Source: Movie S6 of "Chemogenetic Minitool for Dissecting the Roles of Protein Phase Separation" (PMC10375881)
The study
The authors build SPARK-ON, a tool in which the drug lenalidomide makes two engineered protein parts, CEL (from cereblon) and ZIF (from Ikaros), bind each other. Each part is fused to EGFP and to a tag that self-assembles into multimers, so the drug links many copies together. They use the tool to control protein condensates in living cells.

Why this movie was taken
It is part of the basic description of the condensates made by the tool itself, before it is applied to other proteins. Living HEK293 cells express CEL-EGFP-HOTag3 (HOTag3 is described as a hexamer) and ZIF-EGFP-HOTag6 (a tetramer), with lenalidomide used to induce condensates. Green is EGFP, carried by both constructs; bright round bodies are condensates. It is a single-panel, close-up time-lapse matching Figure 2E, where condensates are about 2.4 µm across at the start. Frame interval is not stated, and no clock or scale bar is visible in the frames seen.

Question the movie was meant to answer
How do neighbouring condensates behave over time, and what do their shapes suggest about their material state?

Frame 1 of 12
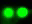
Lenalidomide has already driven the two SPARK-ON proteins into dense condensates inside this living HEK293 cell, and two of them now lie side by side, still separate. The drug works as a molecular glue: in structures of related complexes, such drugs bind a pocket on cereblon and create a surface that recruits the zinc finger (PMC10716131), as ZIF should be recruited to CEL here. One such bond would only make a pair, but HOTag3 gathers about six CEL copies and HOTag6 about four ZIF copies, so each assembly can hold several partners. Above a threshold concentration, such a network is expected to separate from the cytosol into a protein-rich phase.

EGFP on both constructs reports where they concentrate: two compact, nearly round bodies, each about 2.4 µm across, with centres about 3.0 µm apart and so a dim gap of roughly 0.6 µm. The larger looks about 1.2 times longer than wide, which coarse sampling may cause. The faint signal outside them may be unassembled protein, though blur contributes, and the saturated interiors hide any internal structure.

Roundness fits a liquid whose surface tension minimises its area, but a gel that set while round would look the same. The test is contact. Liquid droplets should join through a neck and relax into one larger sphere; solid-like bodies should stick and keep their outlines. Here they have not yet touched, so their material state remains open.

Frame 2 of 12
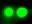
The two condensates remain separate, but they may have drifted slightly closer. The smaller one has shifted toward its neighbour by perhaps 0.1 to 0.2 µm, and the facing edge of the larger one also sits a little nearer, so the dim gap between them is slightly narrower. A shift this small is close to the resolution of the image, so later frames must show whether it continues.

Condensates this large probably move by slow, random jostling in the crowded cytosol, helped by cytoplasmic flow and motor-driven stirring. A single step toward each other therefore does not imply attraction. The smaller condensate looks a bit narrower, but a slight change in focus could trim its blurred rim, so this is not evidence that it is losing protein to the larger one. Both stay round, and without contact their fluidity is still untested.

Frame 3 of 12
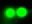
The smaller condensate keeps moving toward its neighbour, confirming the drift that was uncertain before. Its centre has shifted by roughly 0.4 µm, mostly toward the larger condensate but also partly sideways, while the larger one stays nearly in place. This is therefore real movement within the cell, not drift of the whole cell or stage. The step is probably cytoplasmic jostling or flow. Direct attraction is unlikely to act before the surfaces meet, because binding between CEL and ZIF needs molecular contact.

Their centres are now about 2.5 µm apart, hardly more than one diameter, so the space between their surfaces has shrunk to perhaps 0.1 µm, too little to resolve here. It holds much more EGFP signal, but the blurred rims of two separate bodies this close would add at least as much, so this need not be a protein bridge. The smaller condensate looks broad again, which supports the view that its earlier narrowing was a focus effect and not protein loss. Both remain round, and the contact that would test their fluidity is now very close.

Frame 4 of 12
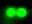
The two condensates are now probably at or close to first contact. The smaller one has moved roughly another 0.2–0.3 µm, ending level with its neighbour, which has barely moved. EGFP signal between them has risen clearly and is strongest along the line joining their centres, where a first bridge of condensed protein should form.

If their surfaces have met, unoccupied CEL and ZIF sites on opposing multimers could bind through lenalidomide and stitch the two networks together. In a fluid, surface tension would then widen that bridge. However, two blurred rims brought closer would also add most light at this narrowest point, so a true neck is not yet proven.

Neither body is clearly stretched toward the other, and both keep nearly round outlines. If the bridge persists and broadens, that would show fusion; a fixed waist would suggest sticking or very slow flow, and renewed separation would mean only a close approach.

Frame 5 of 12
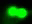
The two condensates now appear joined. Condensed protein runs between them through a broad waist roughly 1.9 µm wide, about four-fifths of the width of either body, where the signal still dipped one frame ago. The smaller one has moved about another 0.5 µm, mostly toward its neighbour and partly sideways. The larger has slipped about 0.1 µm the other way across their axis, so the pair has tilted, while its far edge has stayed nearly in place.

Their centres lie about 1.9 µm apart, less than one diameter, so they can no longer be two intact spheres side by side at one level. Either protein has begun to flow from one into the other, or one body partly overlaps the other in depth. If they have joined, CEL and ZIF on opposing multimers have probably bound through lenalidomide. If individual bonds break and re-form, surface tension can then pull material into the sharply curved neck. The waist's width cannot decide between these, because two overlapping, blurred discs at this spacing would look almost as broad.

Fusion is not complete: both lobes remain distinct, with a notch on each side of the waist. Whether those notches fill and the pair rounds up will show how freely the protein flows.

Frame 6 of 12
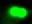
The joined condensates are probably now flowing into one body. The waist has widened from about 1.9 µm to roughly 2.2 µm, nearly the full width of either lobe. The notch on one side has filled almost to a straight edge, leaving only a shallow step on the other, while the pair has shortened from about 4.3 to 4.0–4.1 µm. This weakens the idea of rigid bodies stuck together, which should keep their waist. CEL–ZIF bonds probably break and re-form fast enough for surface tension to move protein into the concave neck. In simulations of similar two-partner networks, droplets merge when such bonds exchange quickly and stall when they are long-lived (PMC11788481).

The shortening is one-sided: the smaller lobe's far end moved in by about 0.3 µm while the larger one's stayed put. Free droplets of similar size should draw in from both ends, so the larger may be held by its surroundings, or the whole pair may be drifting in the direction the smaller one was already travelling. Some overlap in depth remains possible. The body is still elongated, so rounding is incomplete.

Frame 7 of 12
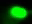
The merged condensate is rounding up. The waist has disappeared, leaving one smooth oval, and the body has shortened again, from about 4.1 to 3.8 µm, while its width has grown to roughly 2.5 µm. Shortening with thickening is what a fluid does when surface tension reduces its area; two gels stuck together would keep their notches. CEL–ZIF bonds are therefore probably rearranging within the network, although bond exchange itself is not visible here.

If volume is conserved, two 2.4 µm spheres should make one of about 3.0 µm. The present oval is still longer and narrower than that, with a length-to-width ratio near 1.5, so relaxation is incomplete, and its slight tilt retains a trace of the two original lobes.

The smaller lobe's end does most of the moving, about 0.3 µm, but the larger one's far edge now also draws in by just under 0.1 µm. The larger side is therefore not rigidly fixed. Even shortening from both ends combined with a drift of the whole body would give this pattern, as could partial anchoring or one body sliding over the other in depth.

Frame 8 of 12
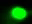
The merged condensate is now approaching a sphere. It has shortened from about 3.8 to 3.5 µm and thickened from roughly 2.5 to 2.7 µm, so its length-to-width ratio has dropped from about 1.5 to 1.3. The flank beneath the former smaller lobe has filled out, partly because the whole body has also shifted sideways by about 0.2 µm, and some of the tilt left by the two lobes has gone. The size fits the roughly 3.0 µm sphere expected if volume is conserved, and a width well beyond either original body makes simple overlap in depth less likely.

The shortening may be slowing slightly, from about 0.35 µm per frame to 0.3 µm. A viscous droplet should slow in time, because the surface-tension drive fades as curvature evens out, but one such step proves little. The CEL–ZIF network probably still rearranges internally, although slow elastic relaxation is not excluded. Without the frame interval, the pace cannot be turned into a viscosity.

Both ends now draw in: the smaller lobe's by about 0.2 µm and the larger lobe's by just under 0.1 µm, so the shortening is less one-sided than before.

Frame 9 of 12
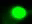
The merged condensate's relaxation has slowed sharply. It is now about 3.4 µm long and 2.8 µm wide, having shortened by only about 0.1 µm, against about 0.3 µm in the previous frame, which is close to what these blurred edges can resolve. What little movement remains is at the former larger lobe's end. The flanks look more even and the tilt is smaller. The fuller dome on one side comes mainly from the whole body moving back sideways by about 0.1 µm, not from a change of shape.

This near-plateau is what a viscous droplet should show once surface tension has evened out its curvature and little driving force remains. The estimated volume is still within a few percent of the two original bodies together. The length-to-width ratio is about 1.2, but the larger condensate showed nearly the same ratio along the same direction before contact. The remaining elongation may therefore come from the coarse image and is no evidence for elasticity in the CEL–ZIF network or for a constraint. No seam between the lobes is visible, but saturation would hide incomplete mixing.

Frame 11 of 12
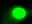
The merged condensate persists as one compact, nearly round body, with only slight changes over these two frames. The former smaller lobe's end has drawn in by about 0.1 µm, while the larger lobe's far edge now stays put. The whole body has also moved sideways by about 0.1 µm, so small changes in the outline of its flanks reflect movement of the condensate or the focus and not further rounding.

Slow final relaxation could explain the end's retreat, but fluid drawn from there should bulge elsewhere, and no flank visibly widens: the projected area has fallen by about 5%. The condensate may be thickening in depth, or slight defocus or bleaching may have trimmed its dimmer rim. Protein loss is not needed to explain so small a change.

The lobes have not reappeared, so the join looks stable. Fusion followed by a near-plateau favours a liquid-like CEL–ZIF network. The ratio of about 1.2 is no clear departure from round, given that the larger condensate looked much the same before contact.

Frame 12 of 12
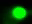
The merged condensate has nearly settled, and only its former smaller end still draws in, by roughly another 0.1 µm, while the opposite edge stays put. The body is now about 3.2 µm long and 2.7 µm wide. That ratio, near 1.2, is close to the one the larger condensate had before contact, so any true elongation left is too small to tell from the image. The continued retreat could be slow final rounding, but the width does not grow and the projected area has fallen by about 8% since frame 9. Thickening in depth, slight defocus, bleaching or a small loss of protein would fit as well.

Across the movie, two separate bodies touched, formed a waist, lost it and became one body close to the 3.0 µm expected from conserved volume. This favours a viscous, liquid-like CEL–ZIF network, probably held by bonds that break and re-form. The shape alone cannot show how fast molecules exchange inside, or exclude weak elasticity.

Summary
Lenalidomide links CEL to ZIF, and because HOTag3 and HOTag6 each gather several copies, these bonds build a network that is expected to separate from the cytosol as a dense phase. EGFP on both proteins shows two such condensates in a living HEK293 cell. No frame interval is given, so times are frame numbers.

In frame 1 the condensates are nearly round and about 0.6 µm apart. By frame 4 they are at or close to contact: the smaller has moved about 0.6 µm toward its neighbour, which has moved about 0.2 µm the other way. In frame 5 a broad waist joins them. It nearly fills by frame 6 and becomes a smooth oval by frame 7, and the length-to-width ratio falls from about 1.7 in frame 6 to 1.2 in frame 9. Little changes after that, leaving one body about 3 µm across, as expected if two 2.4 µm spheres combine. Surface tension probably drives this flow while CEL–ZIF bonds break and re-form.

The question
Neighbouring condensates can meet, fuse and relax into one rounder body, which suggests a viscous, liquid-like state. The movie answers the behaviour part clearly for this pair and the material-state part only partly. Frames 1 to 4 show the approach, frames 5 and 6 the waist forming and filling, and frames 7 to 9 most of the rounding. Rigid bodies would have kept their waist, and the widening during fusion argues against simple overlap in depth, although the waist in frame 5 alone does not. The slight elongation at the end is no greater than could come from the image, because the larger condensate showed nearly the same before contact.

Two other movies of the study support the liquid reading. In Movie S5, filmed at 5 s intervals, a pair goes from a clear waist to nearly round in about 25 s. In Movie S7, after lenalidomide removal, most of the bright condensate signal is gone within about 5 minutes, so the assemblies are reversible. However, the present movie is one event, without a known interval and with saturated interiors. It cannot give viscosity, molecular exchange rate or internal mixing, or exclude weak elasticity; many condensates are viscoelastic fluids, whose fusion time depends on more than viscosity and surface tension (PMC8514506).

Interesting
1. Relaxation is uneven. From frame 6 to 12 the smaller lobe's end moves in by about 0.7 µm and the larger lobe's by about 0.2 µm, most of it by frame 9. A membrane, organelle or filament may hold one side, but even shortening plus a drift of about 0.25 µm would look the same, and the fusing pair in Movie S5 also draws in mostly from one end. The asymmetry is fairly certain, its cause is not. Image membranes and cytoskeleton alongside many fusions, in three dimensions.

2. Rounding slows sharply after frame 8, and later only one end retreats while the projected area falls by about 8% from frame 9 to 12. A viscous droplet would slow as its driving force fades. Elasticity or ageing could add to this, and defocus, bleaching or slight protein loss could mimic the late shrinkage, so confidence is low. Use fast, unsaturated, timed imaging, and FRAP on young and old condensates or at different lenalidomide doses.

3. Contact may not lead straight to fusion. Here a waist follows apparent contact by one frame, but in Movie S5 one pair appears to stay side by side for about a minute before it merges. A thin film of cytosol, a membrane between them, different heights, or slow exchange of CEL–ZIF bonds could each cause such a delay. Confidence is low, because blur hides true contact. Measure the delay for many pairs in three dimensions and at different drug doses.

4. The smaller condensate approaches in successive steps toward its neighbour (frames 2 to 5). Cytoplasmic flow or motor-driven stirring could carry it, though a random walk can look directed over so few frames. Confidence is low. Track many condensates with and without nocodazole, actin inhibitors or ATP depletion.

